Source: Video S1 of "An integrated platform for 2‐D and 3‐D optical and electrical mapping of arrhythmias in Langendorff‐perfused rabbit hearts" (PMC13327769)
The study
The authors build a set-up that records isolated, perfused New Zealand White rabbit hearts with three high-speed cameras, contact multi-electrode arrays and electrodes on a surrounding tank, and compare the signals in several rhythms.

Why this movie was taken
It is the example of optical signals over time in sinus rhythm with atrioventricular (AV) block. The voltage-sensitive dye Di-4-ANBDQPQ reports transmembrane potential; blebbistatin suppresses contraction. Top row, left to right: anterior view of right and left ventricles; right atrium and right ventricle; left atrium and left ventricle. Grey is the raw camera image; the overlay is normalised signal, transparent at 0, and at 1 green for ventricular or dark yellow for atrial regions. Electrode arrays lie on the heart. Middle row: atrial signal from a selected point in each view; bottom row: ventricular signal. Red dots mark the current time. Recorded at 500 frames per second; printed clock 2 to 2798 ms. No scale bar.

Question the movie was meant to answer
When and where does the optical signal change in the atria and the ventricles, and how do their timings relate?

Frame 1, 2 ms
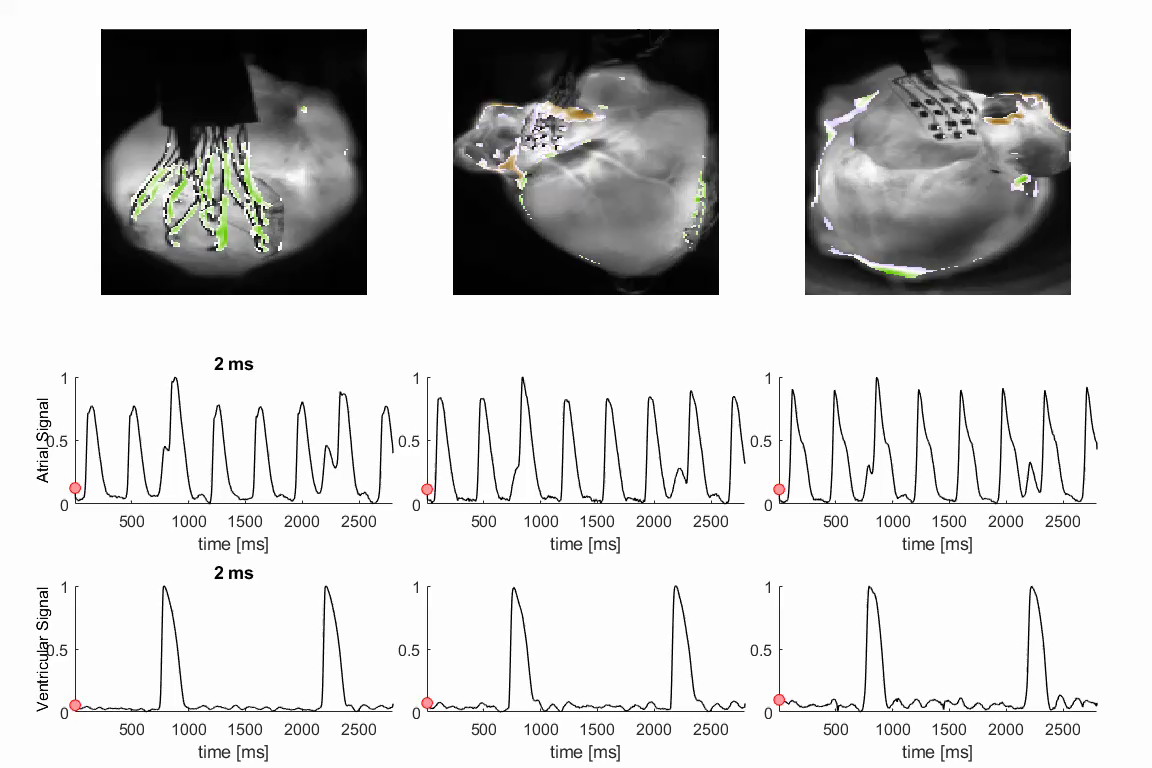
This isolated, perfused rabbit heart works as two electrically excitable chambers, atria and ventricles, normally linked only through the AV node and His bundle. The sinus node in the right atrium normally starts each beat; depolarization spreads cell to cell through gap junctions, pauses at the AV node, then reaches the ventricular walls rapidly through the Purkinje network. Di-4-ANBDQPQ in the myocyte membranes reports this voltage, while blebbistatin suppresses contraction so that motion distorts it less. With the AV link blocked, the experiment asks what each chamber does alone.

At 2 ms both chambers are in electrical diastole, their myocytes near resting potential: all six markers sit near baseline and the walls carry almost no overlay. The scattered signal along electrode leads and tissue edges is probably normalized noise or residual motion, since it follows those borders rather than forming a front.

The full traces already show the dissociation. The atria fire about every 370 ms (about 160 per minute), but the ventricles only twice, about 1.4 s apart, probably from a subsidiary escape pacemaker below the block. Small atrial deflections coincide with both ventricular beats, and are probably ventricular light or motion crossing over rather than extra atrial beats.

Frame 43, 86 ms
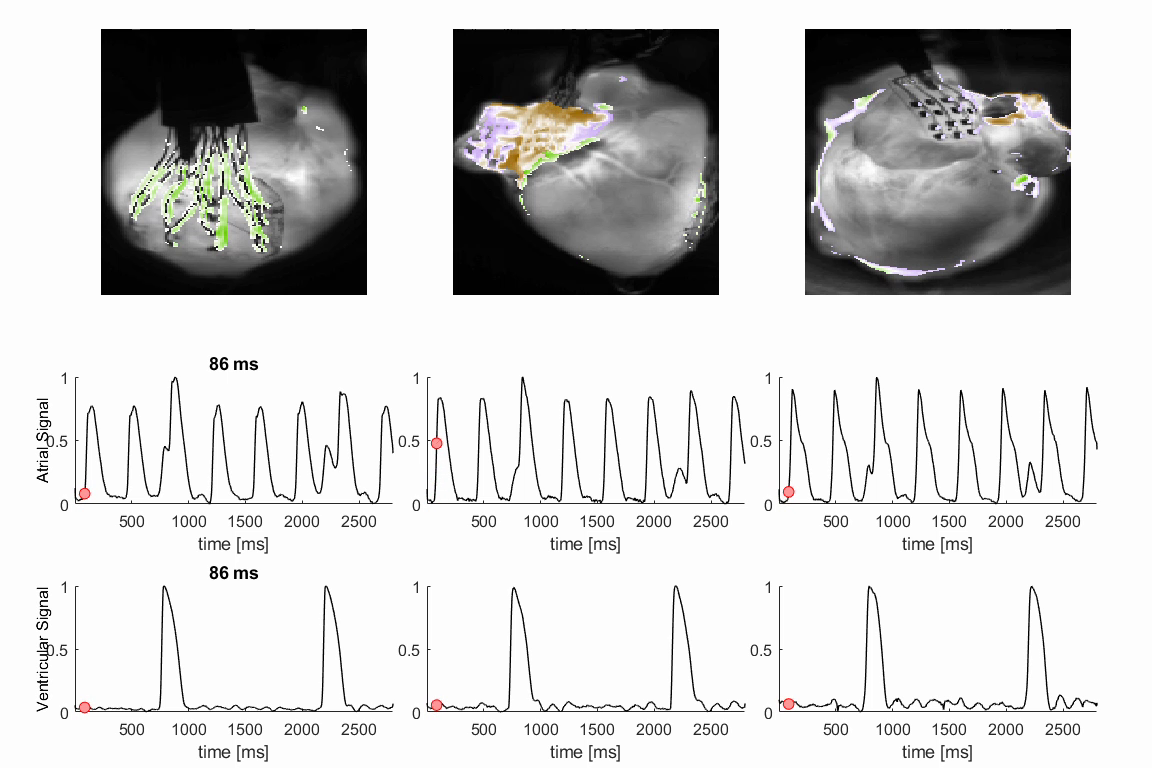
The right atrium now starts a beat, while the left atrium lags and the ventricles stay at rest. Right atrial signal holds at baseline through 56 ms, appears around the electrode array in the atrial body by 74 ms, and reaches the outer lobe, probably the appendage, by 86 ms. The selected right atrial point climbs from about 0.13 to 0.48 in those last 12 ms. This order fits a sinus beat spreading through gap junctions, although the sinus node is not identifiable here. Sodium channels depolarize each myocyte within a few milliseconds; the slower optical upstroke probably reflects averaging over many cells, plus filtering.

The atrial points in the other two views are only about 0.1, consistent with later activation across interatrial pathways such as Bachmann's bundle.

A thin strip along the AV groove, mapped as ventricle, brightens with the atrium. It is probably atrial light or a masking overlap, because the ventricular walls and traces stay flat. It is too early to read that as block, since even normal AV conduction would not have arrived.

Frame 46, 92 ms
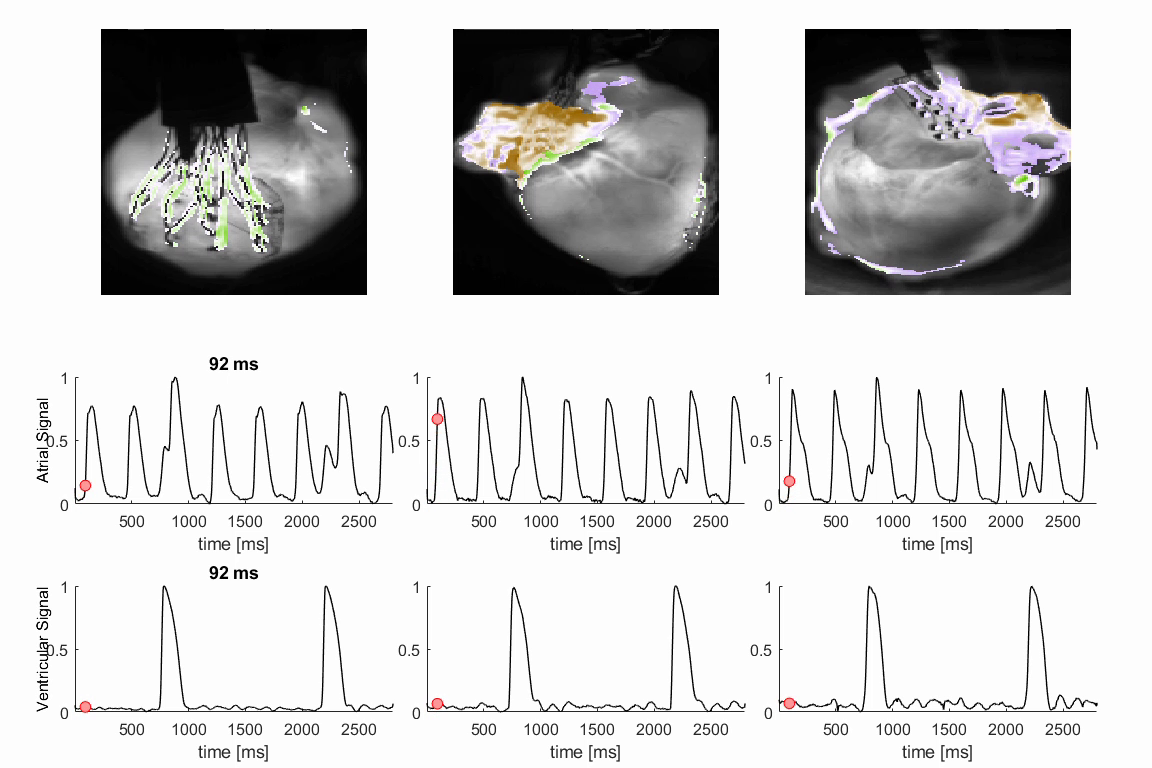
The left atrium is now joining the beat: its selected point doubles from about 0.09 to 0.18, while the right atrial point climbs from about 0.48 to 0.67. The right atrial point was at about 0.13 by 74 ms, so the left trails it by roughly 15 ms at these two sites. In other work this lag reflects conduction through interatrial bundles.

At 86 ms only the far upper corner, next to the right atrium, and scattered tissue by the left electrode array had begun to depolarize; a bright strip along the upper edge was already there at rest, so it says nothing about entry. Within 6 ms, weaker signal appears through the tissue around the array and across the adjoining lobe, probably posterior atrial wall, while the flap that carries the array still rests on its far side. About half of the upper lobe is already past half amplitude and the lower lobe is not, so the wave probably enters from above. The lobe brightens so broadly that fast conduction cannot be fully separated from filtering or scattered light. The anterior atrial point has also begun to rise, to about 0.14.

The ventricular walls remain at rest, and the signal along their rim does not move inward as a front would. Normal AV delay would still explain their silence.

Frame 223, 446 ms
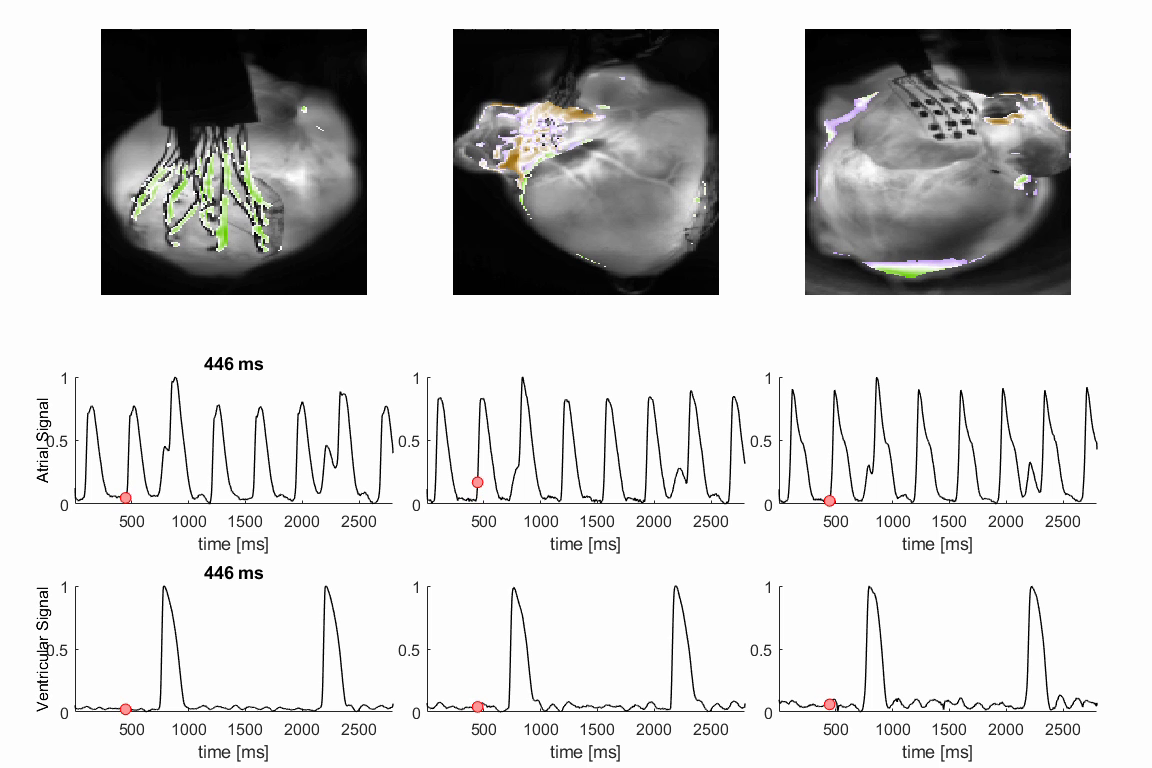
The atria complete one beat and begin the next while the ventricles stay at rest, so AV block is now visible. By 152 ms both atria are depolarized, the left now including the wall beyond its electrode array. Potassium currents then presumably repolarize them: at 212 ms the right atrial point is near 0.28 and the left near 0.47, and by 326 ms all three atrial points are at baseline. Later left activation explains part of that difference, and a longer left action potential may add to it.

At 446 ms the right atrium fires again (about 0.17) with the left still at rest, about 370 ms after the previous upstroke. The ventricles have had far longer than a normal AV delay to respond, yet their traces stay flat.

A patch on the anterior upper border, mapped as ventricle, rises and fades with the atria, so it is probably atrial tissue or light. The apical rim brightens slowly across atrial diastole, more like motion or drift than ventricular activation.

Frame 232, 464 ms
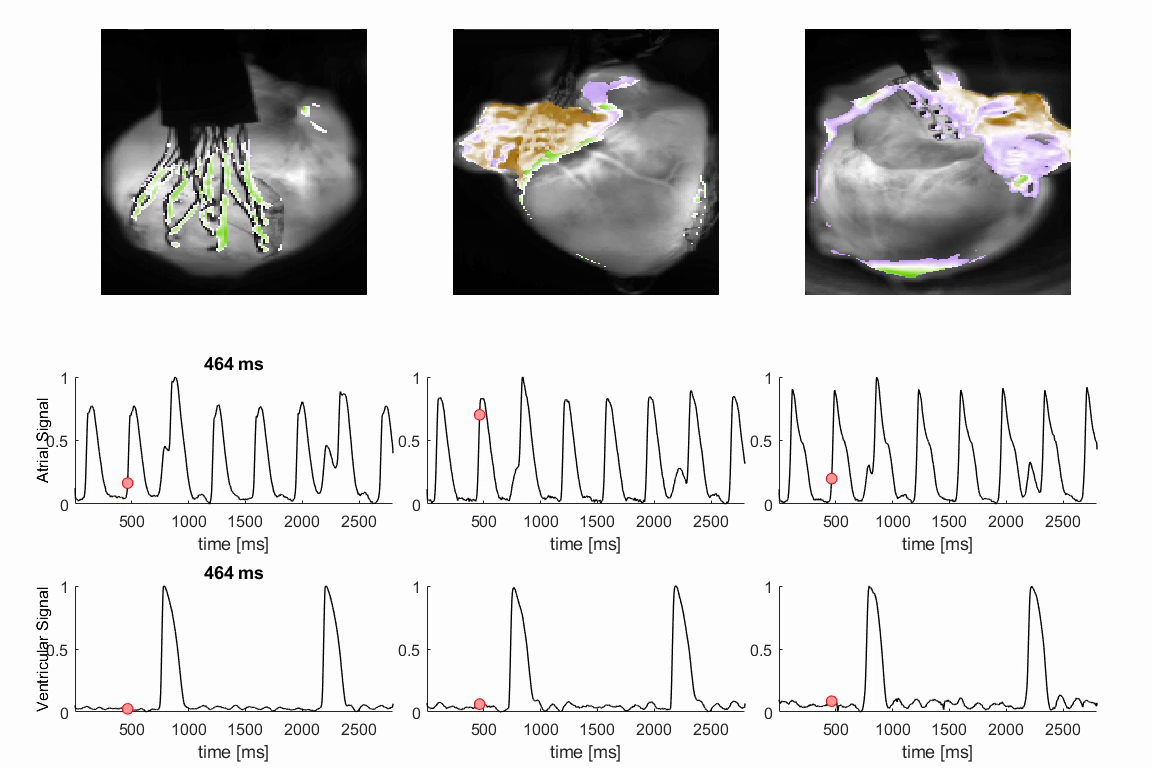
The atria repeat the previous activation sequence, which supports a single regular pacemaker, probably the sinus node, driving them. The right atrial point climbs from about 0.17 to 0.71 as depolarization fills the tissue around the array and the outer lobe. The left point barely changes until 452 ms, then reaches 0.10 at 458 ms and 0.20 at 464 ms. These values nearly match those at 92 ms, so the interatrial delay and the roughly 370 ms cycle are both preserved.

In the left atrial view, signal grows at the far upper corner, then appears by 458 ms beside the array and in a patch low on the adjoining lobe. By 464 ms it covers the lobe and the nearer part of the array-bearing flap, probably the left appendage, whose far side still rests. That faint low patch could mean a second entry, but the upper lobe reaches half amplitude first, at about 462 ms, which favours a wave coming mainly from above.

The ventricular walls remain at rest, and the AV-groove strip brightens with the right atrium again, consistent with atrial light.

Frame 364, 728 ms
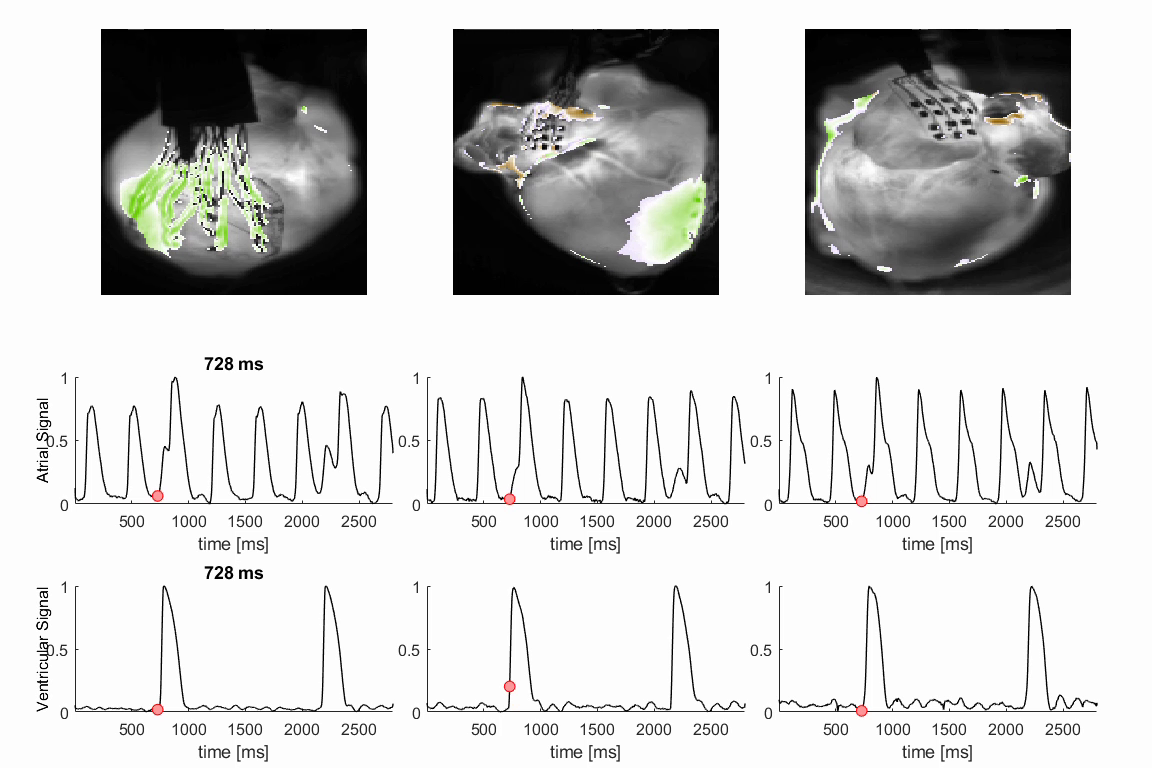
The right ventricle now starts a beat of its own while both atria are at rest. By 728 ms one patch has depolarized on its anterior free wall, toward the apex; both views of the right ventricle show it. Seen from the right, signal is strongest beside the electrodes and fades across the free wall, so the wave is probably spreading away from there. The right ventricular point is near 0.2, while the anterior and left ventricular points stay at baseline.

The last right atrial upstroke was about 280 ms earlier, and all three atrial points were back at baseline by 686 ms, so this is probably an escape beat rather than a conducted one. Its pacemaker could be in the right bundle or Purkinje network, with this patch as its exit. A focus higher in the His bundle could also surface here first.

Before this, the left atrium again repolarized last: at 596 ms its point was near 0.43, against 0.2 in the right.

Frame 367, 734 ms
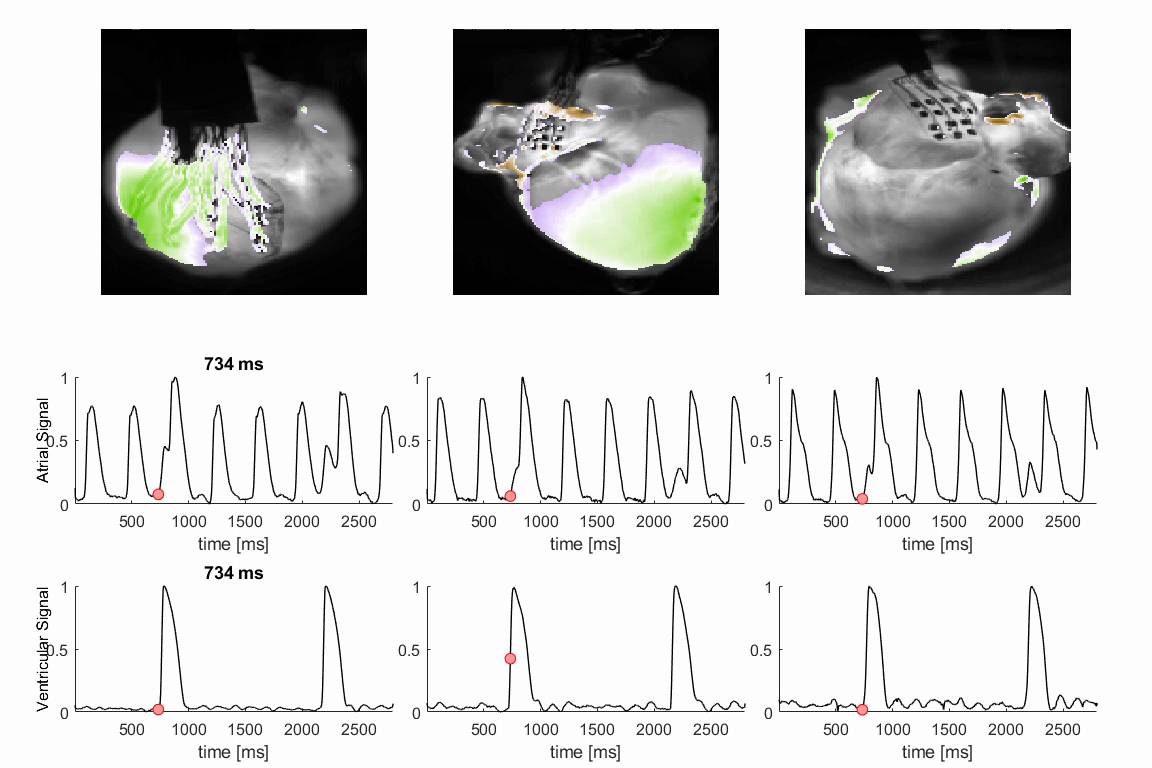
The right ventricle is activating almost as a whole, while most of the left ventricle still rests. Within 6 ms, depolarization has spread from the anterior apical patch over most of the right ventricular free wall, toward the AV groove and the base. It remains strongest beside the electrodes and weakens toward the advancing edge, supporting an early site there. The right ventricular point doubles from about 0.2 to 0.42.

This spread is probably too fast for cell-to-cell conduction through muscle alone, though there is no scale bar. Purkinje fibres, which in opened rabbit hearts conduct at about 2 m/s (PMC10154624), may be activating the inner wall at many points, with signal then surfacing over a wide area; filtering and scattered light could also exaggerate the speed.

The anterior and left ventricular points remain at baseline, so activation is right-first. A small patch brightens on the posterior apical border of the left ventricular view, the side that meets the right ventricle, perhaps where the wave first comes round; motion is possible there. The atria remain near rest.

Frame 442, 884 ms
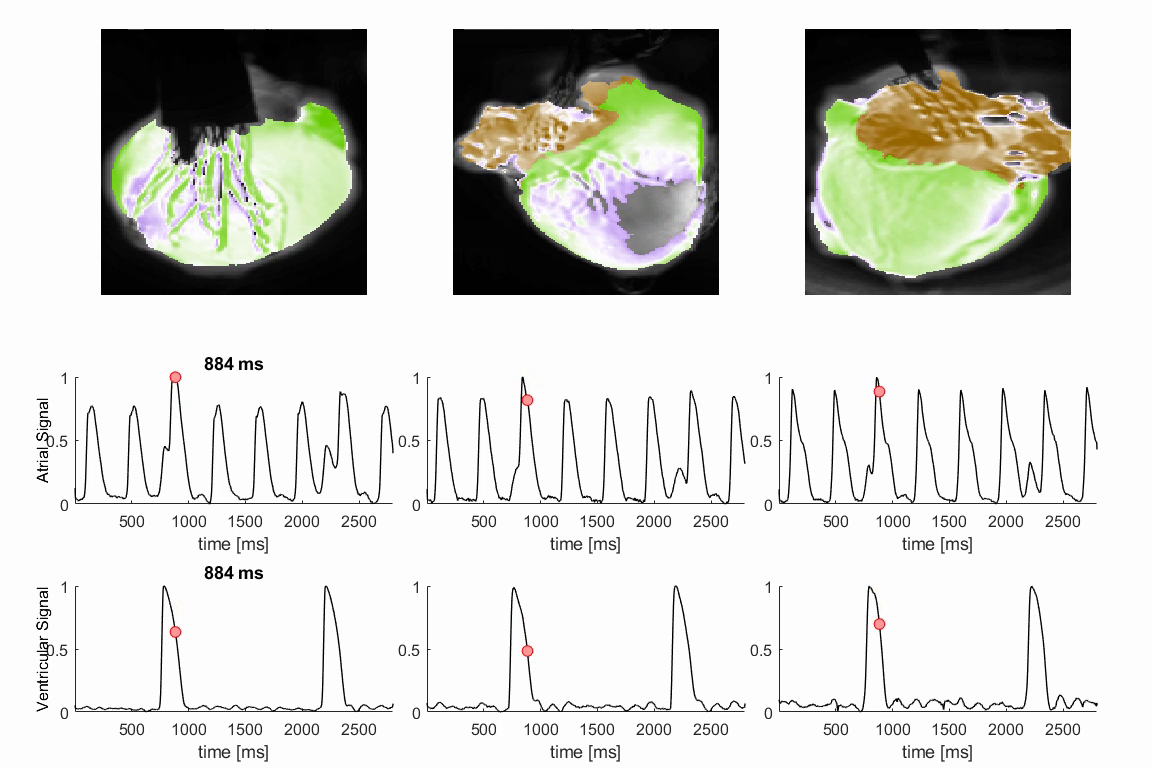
The ventricles complete their escape beat and start to recover, while the atria fire on their own schedule. By 758 ms the right ventricle is fully depolarized, and a wave is entering the left ventricle mainly from its posterior apical border, with a second edge coming round from the front. The two close on the lateral wall beneath the atrial flap, which activates last, at about 780 ms, so the border patch at 734 ms was probably real early activation. The left point trails the right by roughly 35 ms.

Repolarization also begins on the right: signal falls first on the apical free wall, near the early site, and by 884 ms a patch there is near baseline. The right point is about 0.49, the left 0.70. Residual contraction may distort this, since relief appears along the electrodes.

The atrial points rise partway during ventricular depolarization, to about 0.3 in the two side views, then jump from about 815 ms on the right and 835 ms on the left. That preserves the 370 ms rhythm, favouring optical crossover over retrograde capture; the taller peaks fit added ventricular light.

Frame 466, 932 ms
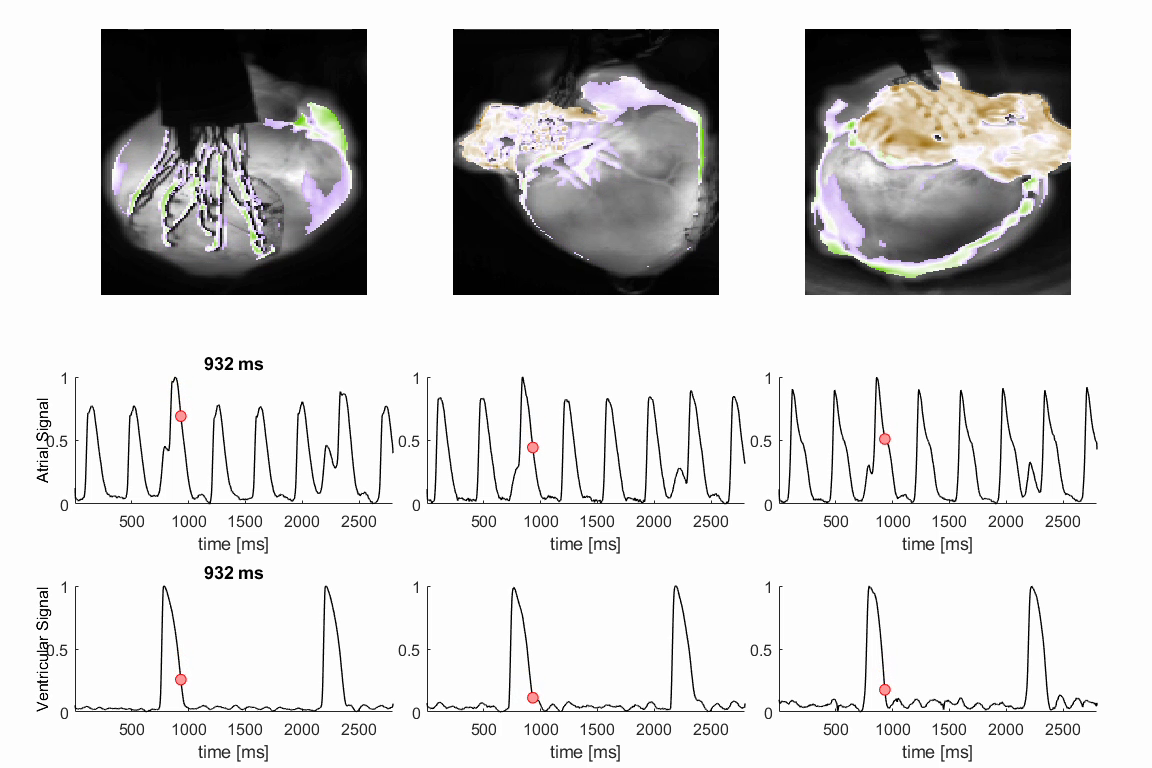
The ventricles have nearly finished repolarizing, while the atria are only partway through their own recovery. Outward potassium currents, with calcium current switching off, presumably return the myocytes to rest. On the right, recovery widens from the anterior apical free wall across most of the chamber by 908 ms, leaving signal chiefly near the AV groove and base, some of it probably atrial light. The order matches activation, but the apical site recovers about 60 ms before the base although it activated only about 20 ms before it. A shorter apical action potential therefore probably adds to the gradient, unless motion beside the electrodes pulls its signal down early.

The left ventricle recovers later. The posterolateral border, activated early, clears first, by about 902 ms, and repolarization then crosses the wall; by 932 ms the main remnant lies on the anterolateral border, seen in two views. Tissue beneath the atrial flap activated last but recovers before that border, so regional action potential duration probably contributes here too. The left point passes half-amplitude about 20 ms after the right, less than its activation lag of roughly 35 ms.

Persistent apical-rim and lead signal is probably motion. The atrial points remain at 0.44 to 0.69, though fading ventricular light may steepen their fall.

